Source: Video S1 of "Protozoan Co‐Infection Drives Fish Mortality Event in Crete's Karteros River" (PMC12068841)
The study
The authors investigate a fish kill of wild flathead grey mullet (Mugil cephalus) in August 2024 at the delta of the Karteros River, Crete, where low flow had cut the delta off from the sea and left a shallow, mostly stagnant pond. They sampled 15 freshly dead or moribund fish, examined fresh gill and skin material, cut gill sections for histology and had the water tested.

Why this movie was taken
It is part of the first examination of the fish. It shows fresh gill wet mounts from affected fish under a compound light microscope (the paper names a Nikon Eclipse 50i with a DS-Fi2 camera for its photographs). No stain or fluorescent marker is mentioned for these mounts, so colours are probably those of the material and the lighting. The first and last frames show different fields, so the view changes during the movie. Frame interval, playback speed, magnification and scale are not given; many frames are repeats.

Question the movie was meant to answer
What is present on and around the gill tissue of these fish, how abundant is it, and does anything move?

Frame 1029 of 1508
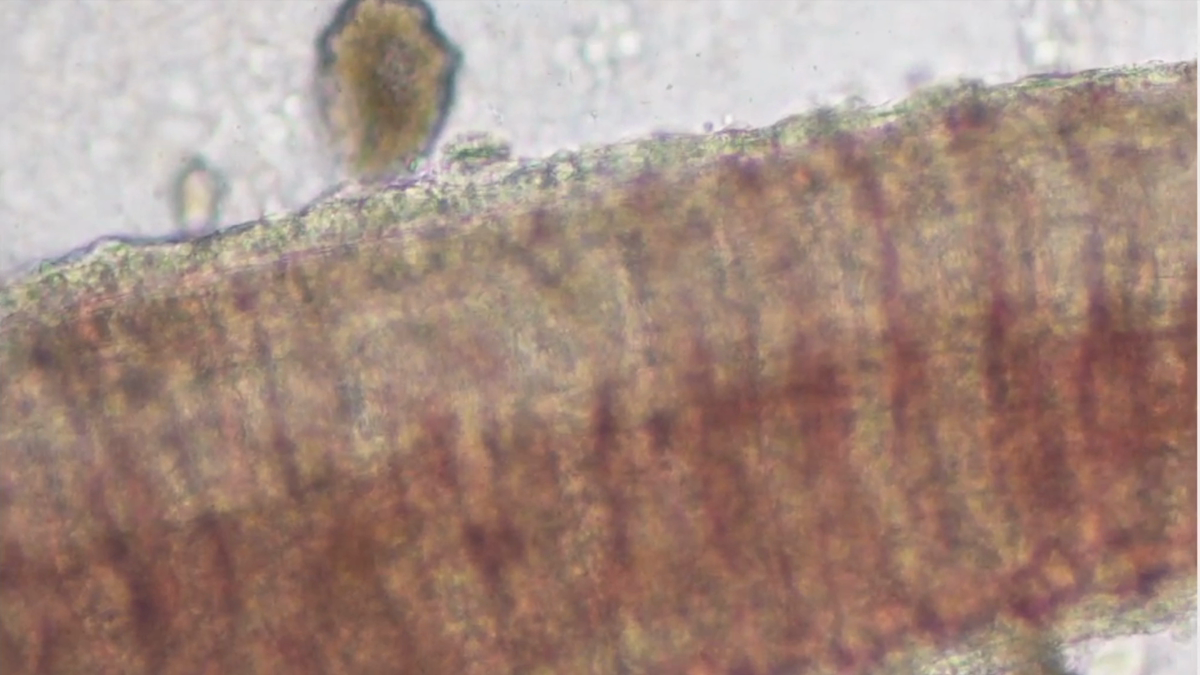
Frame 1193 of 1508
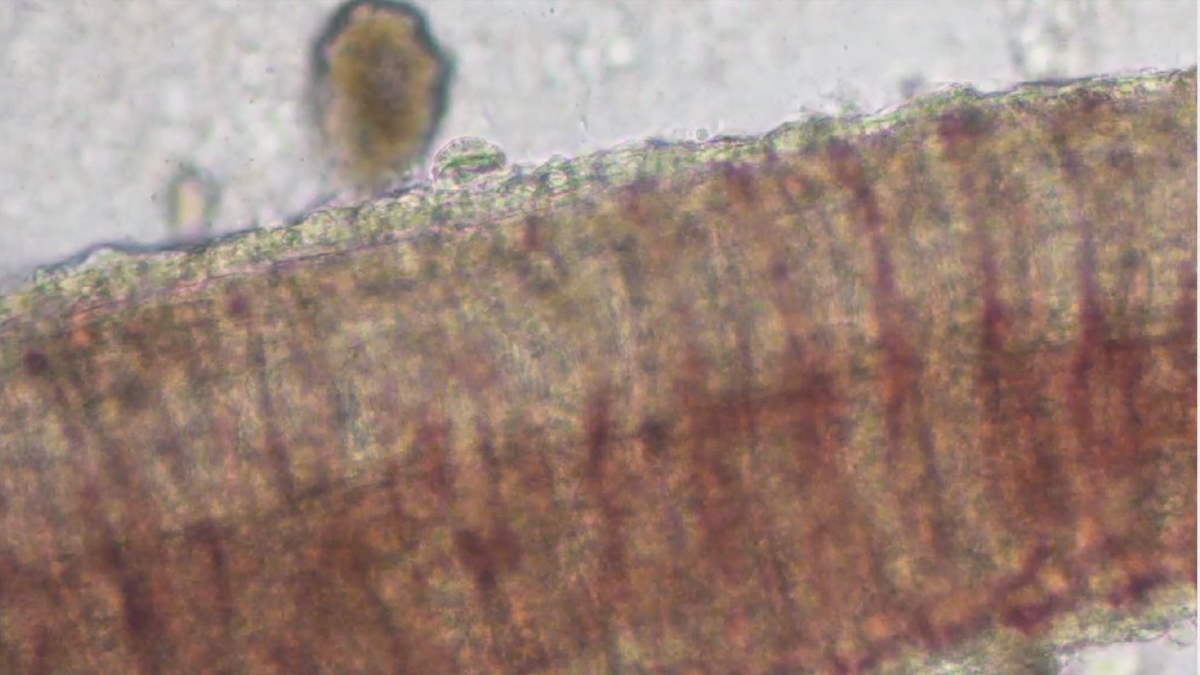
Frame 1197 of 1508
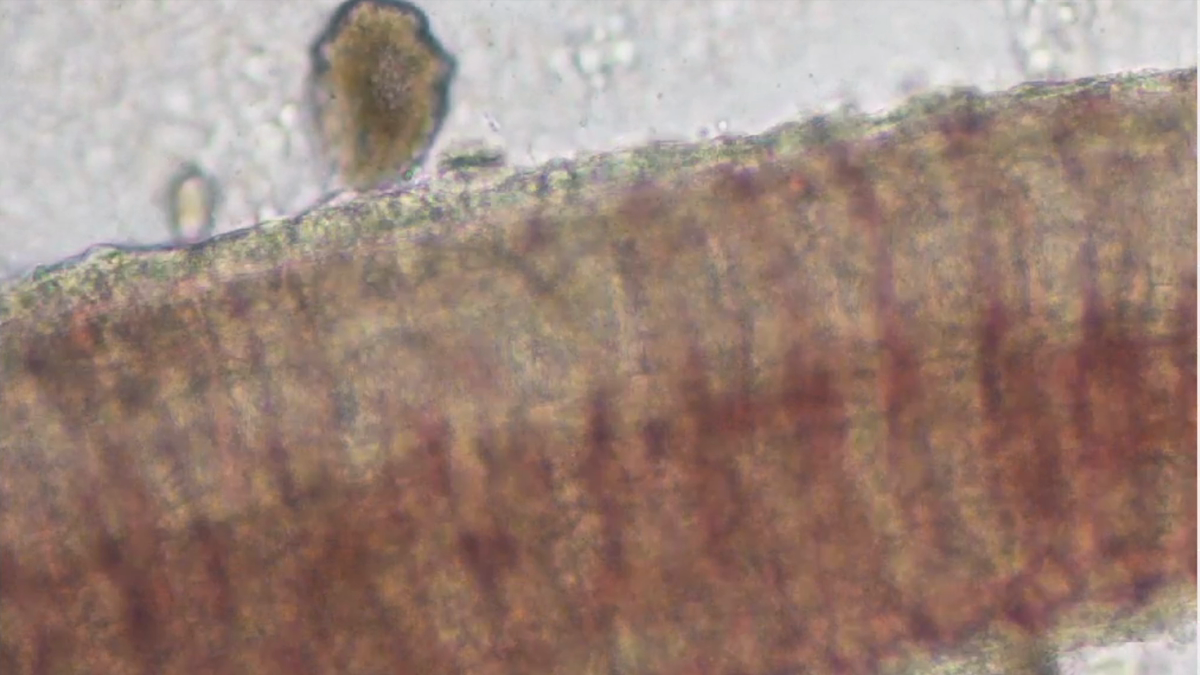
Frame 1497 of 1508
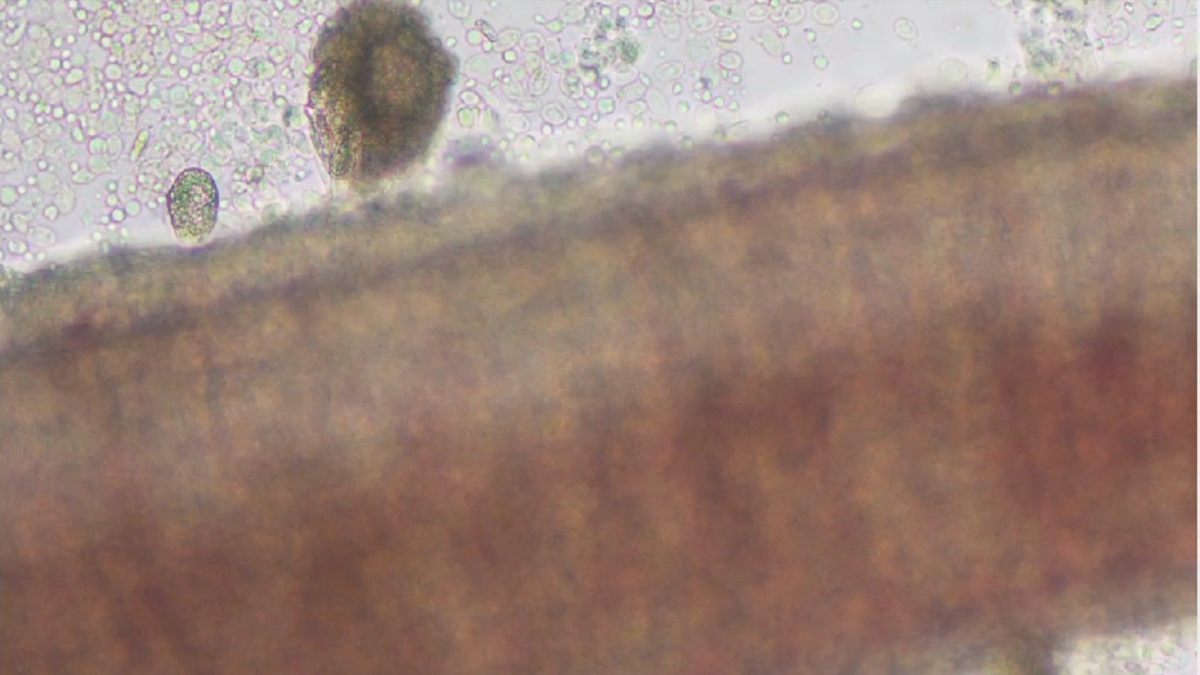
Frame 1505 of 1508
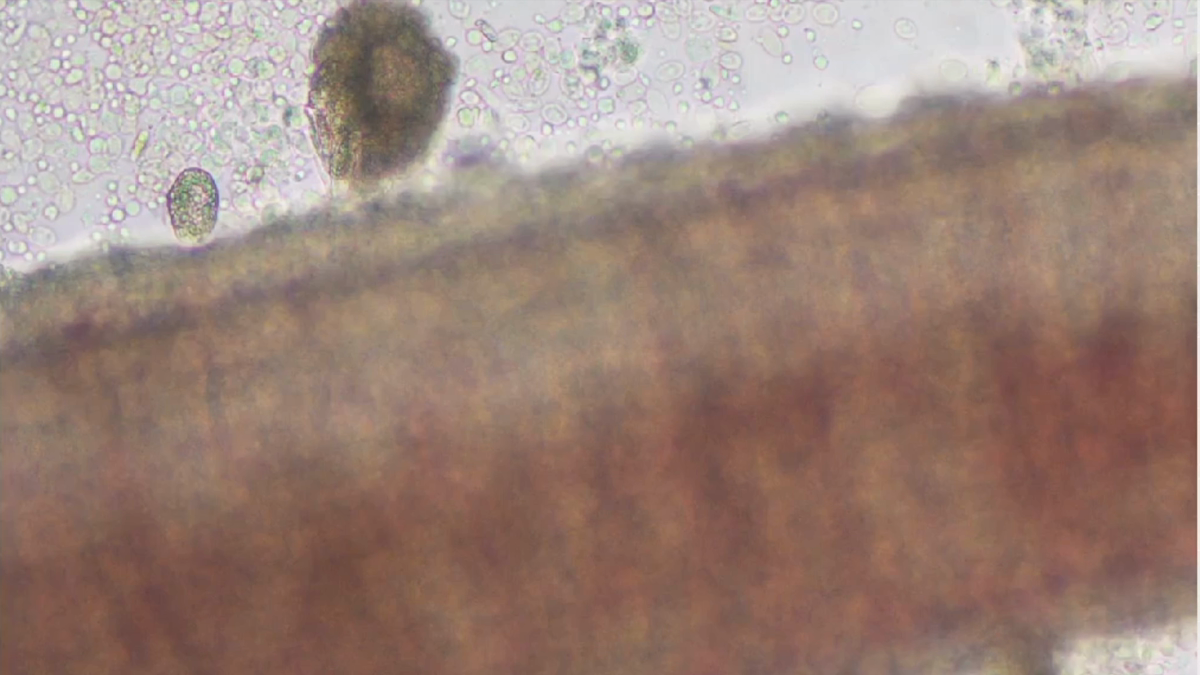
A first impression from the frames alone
Candidate holdfast: fine lines and a translucent veil run from the brown cell to the gill edge. Seen: as focus moves through the cell, a pale strip with a thin beaded outline appears along its tapered side and reaches toward the epithelium, with fine lines converging downward. A paler rounded area is visible inside the cell. Inference: this may be an attachment peduncle or a folded cell covering, and is the movie's best place to test attachment. Wrinkled covering, mucus strands or stacked debris remain alternatives, since no rhizoid is followed into a host cell.

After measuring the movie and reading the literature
Pleated edge on a gill parasite
One brown single-celled parasite on a mullet's gill has a clear, pleated-looking edge that tapers toward the gill; it may well be the cell's own covering, and no anchor into the gill can be seen in this movie.

The brown cell on the last gill field is, by the authors' account, a trophont of Amyloodinium ocellatum, a parasite that anchors to gills with root-like rhizoids. The first reader asked whether a pale strip and fine lines at its tapered base are that anchor.

The tests that bear on this mostly failed to support it. Contact: mapping the frame at which each place is sharpest puts the gill edge and its film at the base at about 1201-1231, the cell body at 1270 and the lower strip at 1294-1303. Down the strip, the best frame jumps from 1294 to 1225 within 7 pixels where the epithelium begins, so the strip is not followed into the gill in one plane. The gill edge is rounded, so hidden contact deeper down remains possible (inference). Lines: neither of two directional tests separates the fine lines, or even the strip, from ordinary texture in control patches. They rest on inspection. Tests that would settle identity or anchorage (calibrated stack, wall stain, flushing, electron microscopy) cannot be run here.

What is seen, in 1 of 1 cell with a focused base, is a sharp-edged pale strip that emerges from blur as focus moves, follows the cell's flank, and stays put. About six other brown-cell views are uninformative. In Fig. 1A, 1 of 4 attached cells shows similar lengthwise lines and a pale margin on its gill side.

I favour the cell's own covering, pleated where it narrows, at about 55%. Published work on sea bass describes a cellulose wall forming a pear-shaped theca on attached trophonts. Host film or mucus is 18%: a thin line does lift from the gill beside the base, but such lifts occur elsewhere on the margin, and transparent sheets lie beside the detached cell in Fig. 1B. Debris or loose cells is 18%, because the upper strip shares the background cells' focus range. The peduncle or rhizoids themselves are 7%: Fig. 1B shows a short knob with a small tuft, unlike a long lateral strip. The pale rounded area is probably the nucleus; it recurs in a free cell, though with low contrast on one side.

So the strip and pale area are there, the fine lines are weak, and the holdfast reading is not supported. The folded covering is favoured but unproven, for one cell only. Attachment by rhizoids is already stated by the source and elsewhere, so little is new.

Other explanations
1. Host epithelial film or mucus along the cell (about 18%). For: a thin line lifts from the gill edge at the base with a clear pocket below it in frames 1201-1234, and a film meets the right flank; transparent sheets lie beside the detached cell in Fig. 1B. Against: similar lifted profiles occur elsewhere on this margin; film and strip focus at different frames; the authors found mucus not excessive, which does not exclude a strand.
2. Overlying or underlying debris or loose cells (about 18%). For: the upper strip's best focus falls within the background cells' range. Against: it follows the cell contour and its lower part focuses before most background cells.
3. Peduncle or rhizoids themselves (about 7%). For: it points at the gill, and the cell is likely anchored. Against: it runs about 75 px along the flank, whereas Fig. 1B shows a short knob with a small terminal tuft; not followed into the tissue.
4. Defocus or compression artefact (about 2%). Against: persistent sharp outline with stable direction, though late frames are a parked view.

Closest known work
Nearest: PMC8779349 (opened by keyword passages; figures not viewed): A. ocellatum on sea bass gills, with a cellulose wall, pear-shaped armoured theca, rhizoids and stomopode seen with stains. Same parasite and attached stage; differs in host and staining, and no folds are mentioned in the passages read. PMC12068841 (source, opened): same fish and mounts; attachment stated, peduncle shown on a detached cell, similar lines visible unlabelled in Fig. 1A. PMC9515224 (opened by passages): A. ocellatum on the mullet Liza carinata, oval to pear-shaped cells with rhizoids. PMC9695384 (opened by passages): Piscinoodinium, similar life style, attaches by rhizocysts. Left as new: only the unlabelled view of one cell's pleated-looking flank in a focus sweep. Lom and Lawler's ultrastructure work, cited in PMC8779349, was not opened and may already describe it.

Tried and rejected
Structure-tensor test of the lines: not above control texture. Directional-average test with controls in the same cell, three other cell views and background: strip and most inner-line patches within control 95th percentiles, all within control maxima. Same feature in other brown cells: bases blurred or hidden. Attachment by shared motion: background moves too during the pan. Epithelial lifting as a mark of attachment: occurs elsewhere on the margin. Six searches found no direct account of basal pleats in open papers. Not runnable: z-calibrated depth, wall stain, flushing, electron microscopy.

